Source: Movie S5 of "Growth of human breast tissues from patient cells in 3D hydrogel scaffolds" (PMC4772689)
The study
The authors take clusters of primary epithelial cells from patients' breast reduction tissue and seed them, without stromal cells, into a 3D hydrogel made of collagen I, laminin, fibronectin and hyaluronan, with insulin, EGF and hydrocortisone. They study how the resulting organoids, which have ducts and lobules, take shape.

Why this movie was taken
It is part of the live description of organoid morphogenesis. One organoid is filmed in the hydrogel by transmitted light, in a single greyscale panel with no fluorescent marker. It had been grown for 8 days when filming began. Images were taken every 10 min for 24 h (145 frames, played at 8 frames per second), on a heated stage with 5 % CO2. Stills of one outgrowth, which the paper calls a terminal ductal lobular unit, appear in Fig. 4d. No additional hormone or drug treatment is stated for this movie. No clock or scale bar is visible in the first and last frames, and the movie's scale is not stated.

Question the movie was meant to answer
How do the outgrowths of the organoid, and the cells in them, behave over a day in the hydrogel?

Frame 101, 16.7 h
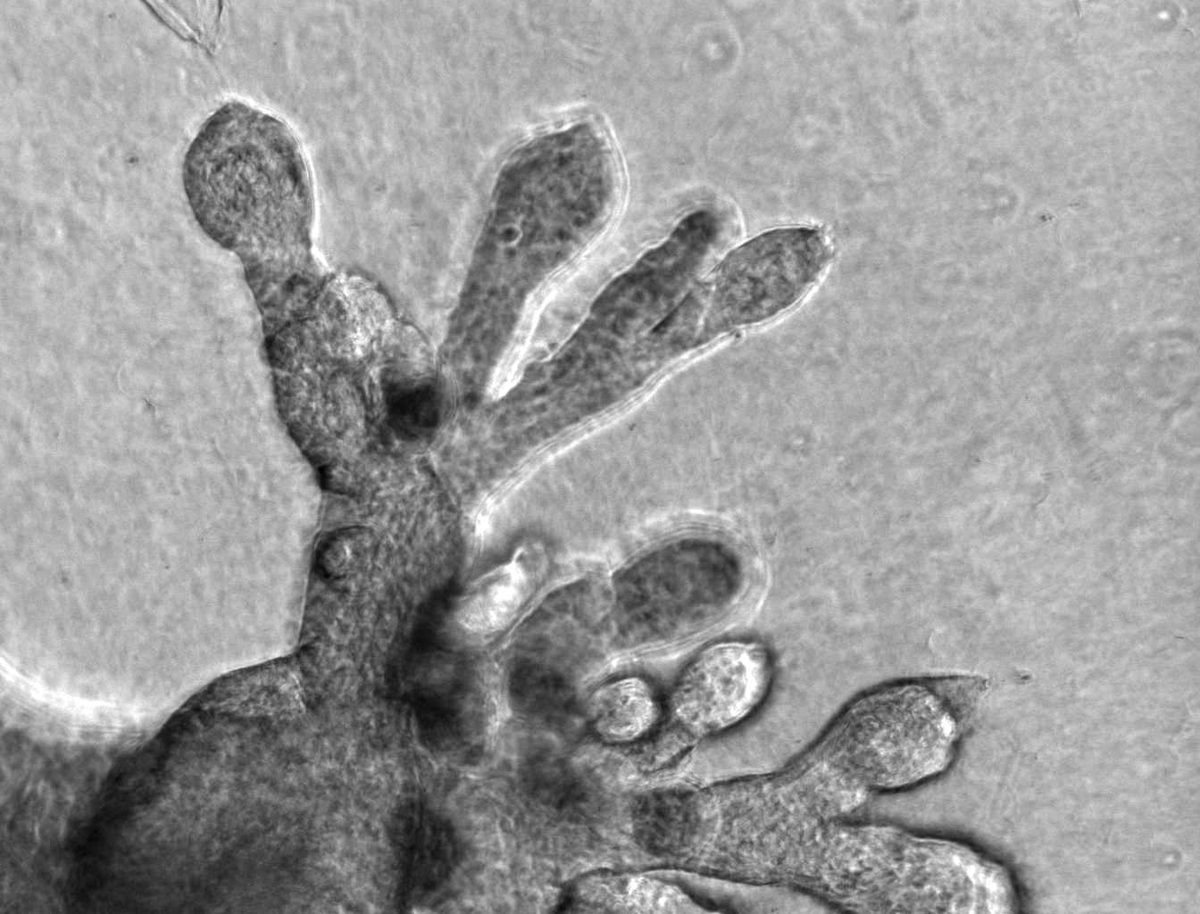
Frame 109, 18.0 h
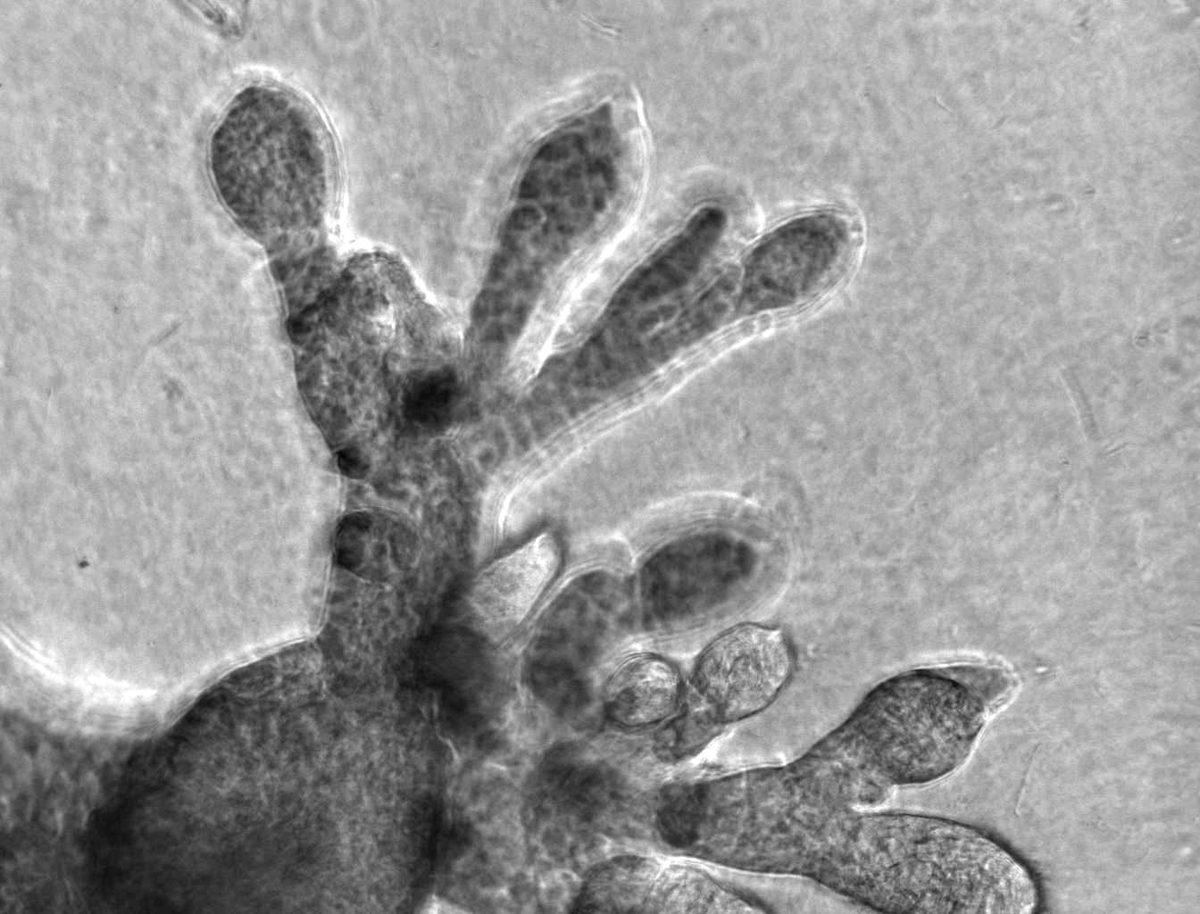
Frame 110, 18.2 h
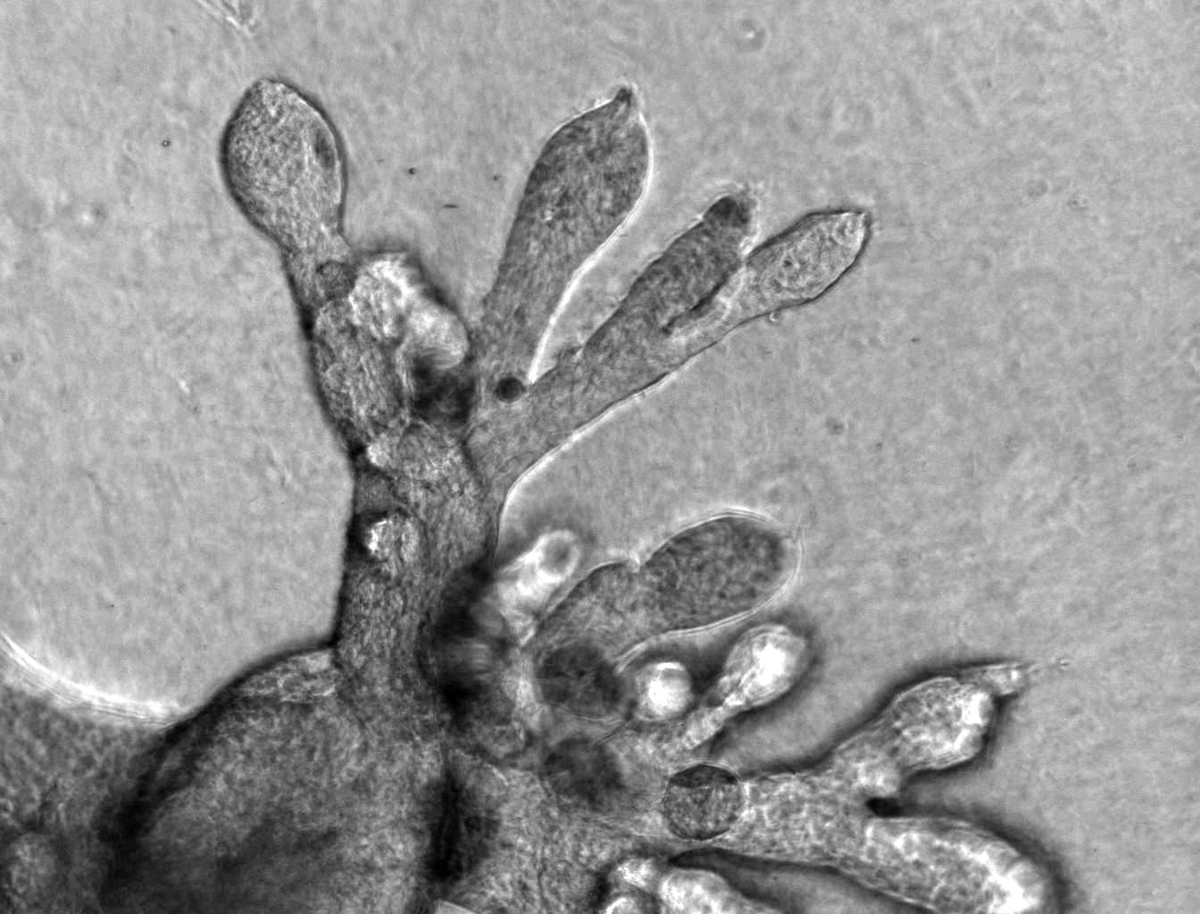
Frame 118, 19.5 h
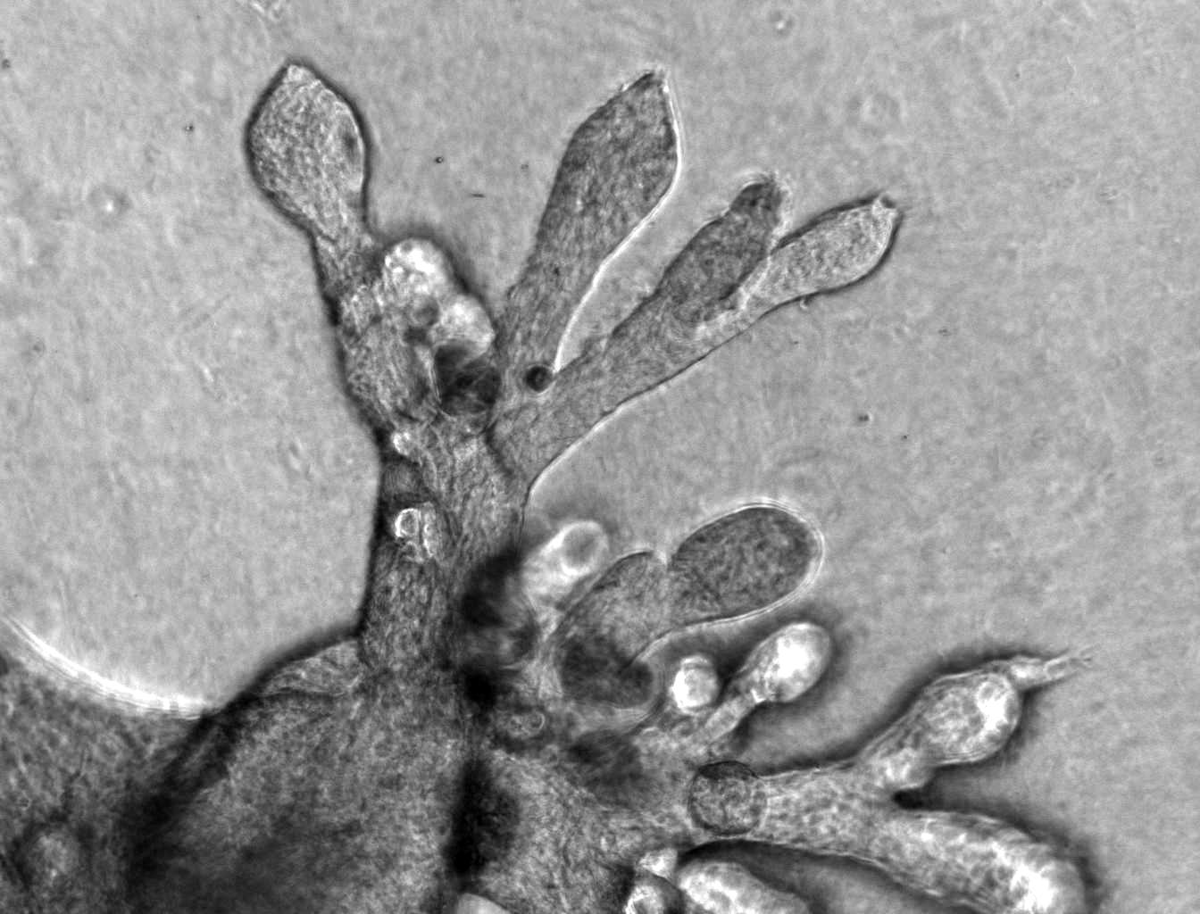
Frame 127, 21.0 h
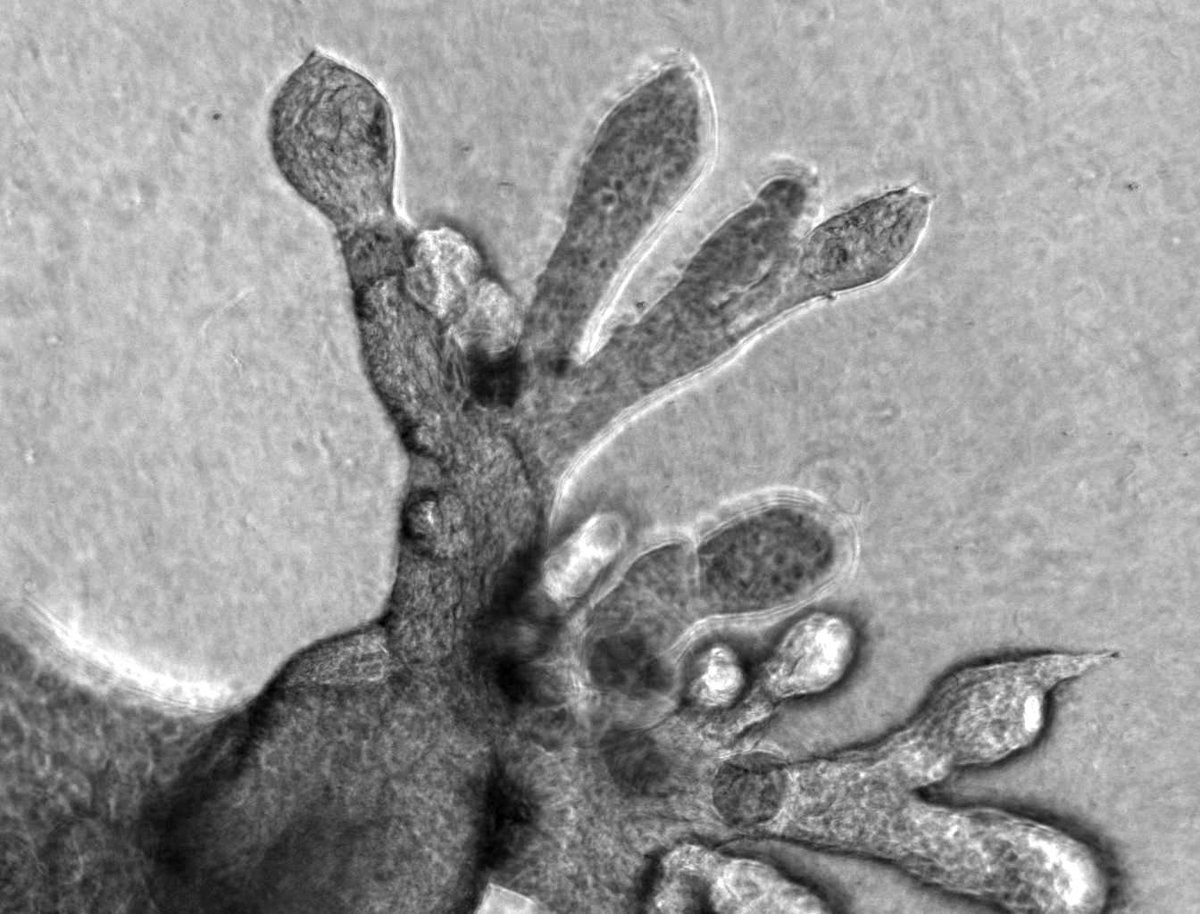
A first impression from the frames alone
The bulb's cells exchange rapidly around an inclusion that does not move, while the end is drawn to an apex. Seen: over 40 min the fine texture inside the bulb is replaced far more completely than in the trunk or fork. The dark oval in the flank, present from about 16 h, keeps its place whenever it is in focus, and the top changes from flat to angular. Known: the authors label this bulb a rotating lobule in a companion clip. The background does not explain the fixed inclusion or the fixed apex. Inference: either an outer, matrix-anchored layer stays still while inner cells rotate, or the inclusion sits near a pole of the rotation axis, or it lies in the gel just outside. The first option would mean the two layers slip past each other, so a tip could rotate and pull on the gel at once.

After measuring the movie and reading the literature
Spinning breast-organoid bud keeps a dark patch
In one bud of a human breast organoid that its authors label as rotating, the visible cell texture changes quickly from image to image until about 21 hours and then nearly stops, while a dark patch stays on one side; the film cannot tell whether that patch sits in a separate, still outer layer.

What the claim most needs cannot be run on this film: a label separating the layers, 3D tracking and depth control. All that follows concerns one bulb with one inclusion in one organoid.

The bud at the end of the leftmost branch is the one the authors themselves call a rotating lobule: Movie S2 is the same recording, matching frames 93 to 144. Rotation is their label. My flow measurements support it only weakly: drift is to the right in most runs, but sideways motion is hardly stronger than lengthwise motion and no two-wall signature appears.

The first reader was right that the texture changes unusually fast. In frames 94-121 it correlates at only 0.49-0.56 between images ten minutes apart, against 0.84-0.88 in the lower trunk and 0.74-0.85 in the neighbouring duct. The other rounded lobule measured behaves the same way (0.57-0.65), so the exchange is not tied to the inclusion. Nor does it last: from about frame 121 it slows, and by 132-141 the bud is nearly as steady as the trunk (0.87-0.92); the second lobule reaches 0.91 (2 of 2). The slowing starts before the refocus at 131/132, but its largest step coincides with it, and the trunk and some ducts become steadier too. Failing health or imaging change cannot be excluded.

The dark oval is real and stays on the right flank, within about 20-30 pixels. Its identity is less secure: it is lost at frames 105-109, has a second patch beside it early on, and looks ragged around 122-131.

Staying in place does not show that an outer layer is still. When a bud turns around its branch, material at the side edge travels mostly towards or away from the viewer. The measured drifts imply, by my estimate, a net turn of 25-85 degrees; a feature starting just short of the edge and ending just past it would seem almost fixed. The opposite flank, with no inclusion, is equally steady. Sliding layers remain possible, since a basal outer layer exists in this system (Fig. 2c).

The tip changes by eye from rounded to pointed between roughly frames 97 and 118. Pointed CK14-positive tips are the paper's own leader cells (Fig. 4). The nearest opened paper, PMC10903482, reports persistent alveolar rotation and uncoupled branch-tip cells in similar organoids.

Verdict: fast exchange and a roughly stationary inclusion confirmed for most of the window; two-layer slip untested; mostly a known behaviour. The late slowdown is the unreported part most worth checking, with labelled nuclei and a viability control.

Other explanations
1. Still outer basal layer with cells turning inside it, about 20 %. For: flank correlations exceed the centre before frame 131; a CK14-positive outer shell is documented in this system. Against: side edges must look steadier in axial rotation and contain the outline; the opposite flank looks the same; no layer label.
2. Inclusion at a pole of a transverse axis, about 7 %. For: it stays near one edge. Against: the authors draw the axis along the branch. In-plane rotation, a separate option, is 0 to -1 degree per frame.
3. Inclusion in gel or an out-of-focus bud outside the bulb, about 15 %. For: a dark disc in the stalk just below looks like a bud seen end-on, and the oval's look changes with focus. Against: it follows the bulb over a drift of about 180 px, but the gel drifts too, so this is weak.
4. Uncoordinated cell shuffling without net rotation, or turnover due to focus change, about 8 %. For: weak direction in the flow. Against focus: neighbouring regions in the same frames stay at 0.74-0.9; depth differences are not controlled. Against shuffling: the authors' arrow.
Late slowdown: true arrest, declining health or light damage, or a different focal depth. It begins before the refocus (0.54 to 0.68), but trunk and ducts b3 and b4 also become steadier, so general decline or imaging change is a serious rival.

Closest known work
Nearest opened: PMC10903482: human primary mammary organoids in collagen; alveoli rotate perpendicular to the branch axis at up to 1 um/min, persistently, reversal in only 5 % (n = 20); branch-tip cells move uncoupled from stalk cells. Same: rotating end buds, tip decoupled from moving cells. Differs: labelled nuclei, hollow alveoli, no fixed inclusion, pointed tip on a rotating alveolus, or arrest in the passages read.
PMC4772689 (source, passages and Figs 2, 4 opened): same bulb labelled rotating; leader tips described; no inclusion, layer slip or arrest.
PMC8115695 (abstract opening only): back-and-forth motion remodels collagen in branch elongation. PMC9943890 (abstract opening only): rotation of flat T84 colonies. Searches for layers sliding past each other gave nothing closer.
Left as new: one inclusion keeping its side in one bulb, and a late slowdown in two lobules of one organoid; neither has a settled cause.

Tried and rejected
Average cross-correlation for opposite-moving walls: single central peak, against a clear two-wall signal. Semblance with shuffled-time control: drift above shuffle, but bulb axial is nearly as high as transverse and run 110-116 is bimodal in the trunk too, so not proof of two walls. In-plane rotation by polar correlation: 0 to -1 degree per frame. Automatic outline failed in defocus and partly at 112, and the inclusion detector jumped at 93-95, 106-109, 135 and 138-142, so apex angle was not quantified. No positive control with known rotation. No physical scale, so speeds are in pixels. No repeated frames among 93-145.

